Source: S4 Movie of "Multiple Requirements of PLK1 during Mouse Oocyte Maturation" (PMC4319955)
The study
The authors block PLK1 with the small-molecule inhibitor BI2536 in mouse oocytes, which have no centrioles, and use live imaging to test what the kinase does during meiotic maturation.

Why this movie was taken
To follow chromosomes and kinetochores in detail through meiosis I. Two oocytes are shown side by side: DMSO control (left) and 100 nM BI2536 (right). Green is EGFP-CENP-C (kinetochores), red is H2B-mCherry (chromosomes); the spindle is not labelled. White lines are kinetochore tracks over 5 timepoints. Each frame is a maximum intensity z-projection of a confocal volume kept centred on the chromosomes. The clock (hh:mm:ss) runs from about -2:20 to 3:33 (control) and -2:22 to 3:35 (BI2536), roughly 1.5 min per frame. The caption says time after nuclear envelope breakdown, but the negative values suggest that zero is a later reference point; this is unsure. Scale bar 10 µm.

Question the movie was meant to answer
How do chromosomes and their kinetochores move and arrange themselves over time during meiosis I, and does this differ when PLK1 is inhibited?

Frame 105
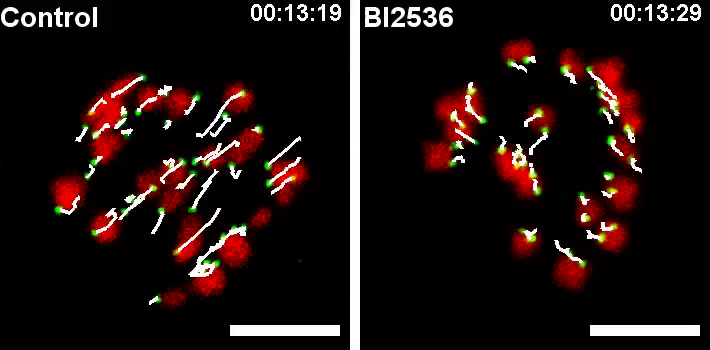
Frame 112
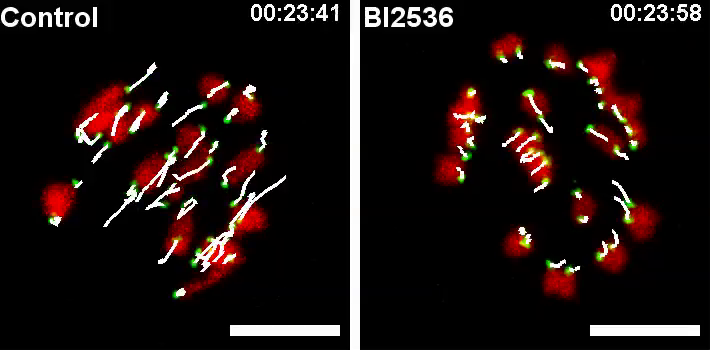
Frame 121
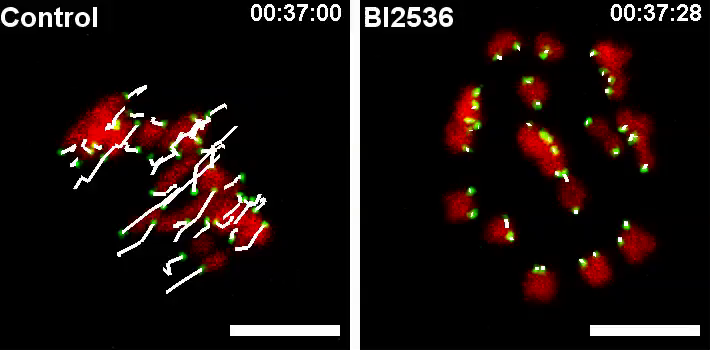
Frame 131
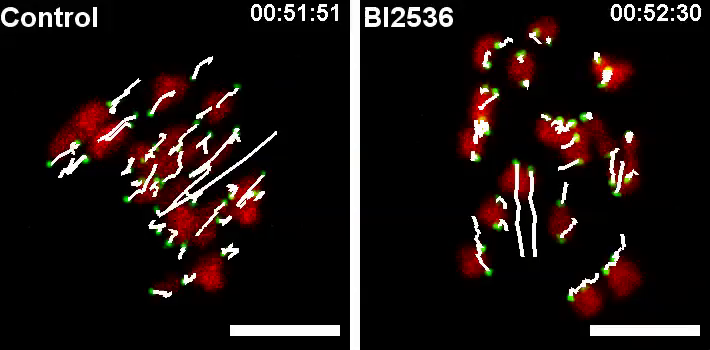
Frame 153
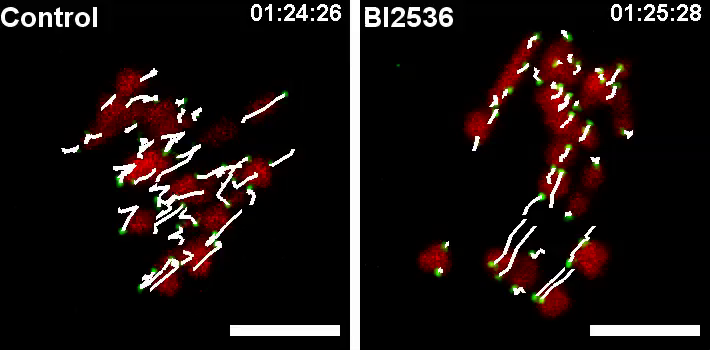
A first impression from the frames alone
A bivalent crosses the interior with both kinetochores leading, then joins a mass whose kinetochores all face the same way. Seen: two CENP-C foci run side by side on straight parallel tracks of about 7 µm within one track window, with chromatin trailing. On arrival they sit level with the other foci, which line the upper edge of the central mass like the rim of an umbrella. Inference: these chromosomes probably answer to one shared pole or aster above the mass, with both homologues attached to it. The common arrest line suggests a balance point between pulling and arm ejection. The endpoint arrangement makes one-sided attachment more specific than the movement alone does.

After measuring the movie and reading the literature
Chromosome pair crosses with both kinetochores leading
In one mouse egg cell with the kinase PLK1 blocked, one chromosome pair travels about 14 micrometres with both of its attachment sites in front, as if both were drawn towards the same end of the spindle, while some 25 minutes later a second pair runs towards the opposite end.

In meiosis I each bivalent should turn its two homologous kinetochores to opposite poles and stretch between them. In the single PLK1-inhibited oocyte of this movie, one bivalent did otherwise: both kinetochores went first and the chromatin followed. What pulled it cannot be tested here, because neither microtubules nor poles are labelled and depth is lost.

The movement is real. Two CENP-C foci 1.1–1.7 µm apart leave the lowest rim position after frame 124 and climb about 14 µm in about 25 min, at up to about 1.2 µm/min. The foci lead the chromatin by about 1 µm in the fast phase. The motion persists against all other foci, so recentring is not the cause, and repeated or saturated frames do not explain it.

It is uncommon but not clearly specific to the drug. In a search for close foci moving together, BI2536 gave 4 linked pairs, of which only this one moves side by side with a clear lead. Control gave 1 pair before anaphase, with a clear lead but oblique alignment. With one oocyte each, that is no comparison.

The endpoint claim fails in part. The pair joins the central mass, but in each of 7 frames some of the other foci face down or sideways; about half face up. The arrest line lasts a few frames before the mass reshapes. A balance of pulling and arm ejection is untested.

The most likely reading is that both kinetochores of this bivalent engaged one side of the spindle. A single pole commanding the whole mass is less likely. A few hand-picked bivalents are stretched along nearly the same direction, and from frame 150 another side-by-side pair runs about 8 µm the other way with its foci leading, although some of that is drift of the lower group, about 5 µm remaining. End-on and lateral links cannot be separated.

The S3 movie shows a microtubule ball becoming a bipolar ellipse with a chromosome at one pole, but has no kinetochore label.

The paper reports chromosomes moving towards poles during biorientation attempts, up to 16 µm from the equator, and its 3D plots show polar bivalents with short, level kinetochore pairs. It does not, in the passages read, describe the paired lead. Attachment of both homologues to one pole is a recognised error, and transient monopolar and asymmetric spindles are known after PLK1 inhibition.

This is a well-resolved example of a known kind of error, in one oocyte, with an overdrawn endpoint. The deciding experiment would label poles, microtubules and CENP-C together and count such runs in several oocytes of each treatment.

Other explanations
1. Lateral transport of both kinetochores by motors, without end-on fibres (about 25%; a sub-form of the best explanation in geometry). For: about 60% of kinetochores lack stable microtubules in BI2536 versus about 25% in control (read from Fig 4E), and the pair is unstretched. Against: nothing in the movie separates it; untested.
2. One dominant pole or an asymmetric spindle above the mass, as the reader proposes (about 20%). For: transient monopolar, then asymmetric, spindles reported in PLK1-inhibited oocytes. Against: mixed facing, a run the other way, and in S3 a ball that becomes a bipolar ellipse. Untested here.
3. Whole-spindle rotation or recentring (less than 5% for the upward run). Against: motion persists relative to other foci, and a neighbouring lower-left body moves down meanwhile. For the downward run, group drift explains part.
4. Two chromosomes moving together or a linking error (less than 5%). Against: one chromatin body accompanies the foci in the frames viewed.
5. 'Crossing the interior' is a projection effect, the path running over the spindle surface (about 50% for that wording only; cannot be tested without depth).

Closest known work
Nearest opened: PMC4319955 (source, passages). Same movie; reports polar excursions and loss of stable attachment. What is left as new is only the description of one run with both kinetochores leading.
PMC4501430 (passages): BI 2536 gives transient monopolar, then asymmetric spindles and late congression in mouse oocytes. It offers a reason for one-sided attachment; the passages read do not follow kinetochore pairs.
PMC3816256 (passages): says, citing Kitajima et al. 2011, that attachments joining maternal and paternal kinetochores to the same pole must be corrected. The known kind; Sgol2 is its subject.
PMC12457643 (passages): reduced KIF11 gives partly bipolar spindles and unstretched outer bivalents. Different perturbation.
PMC7253481 (only reference-list passage seen): cites a paper titled as monastrol causing syntelic orientation in mouse oocytes; that paper was not opened.
PMC4507009 (only reference-list passages seen): age-related univalents, not the same event.
Kitajima et al. 2011 was not opened, so whether it already shows such runs is unknown.

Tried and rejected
A loose co-movement search gave this run but also control hits, most at anaphase and some doubtful links between neighbours. A stricter search gave 4 linked pairs in BI2536 and 1 in control; its last cuts were chosen after seeing the data, the linker misses fragmented tracks (it missed the downward run), and there is one oocyte per treatment, so it is not a rate comparison. Of the BI2536 hits, pair (1,104) leads by only 0.04–0.37 µm, and pairs (106,151) and (151,169) move end to end, not side by side; none is counted as a repeat. S3 could not show or exclude a match. The run could not be matched to Fig 4C. The lead of the downward run relative to the lower group shrinks when drift is removed.

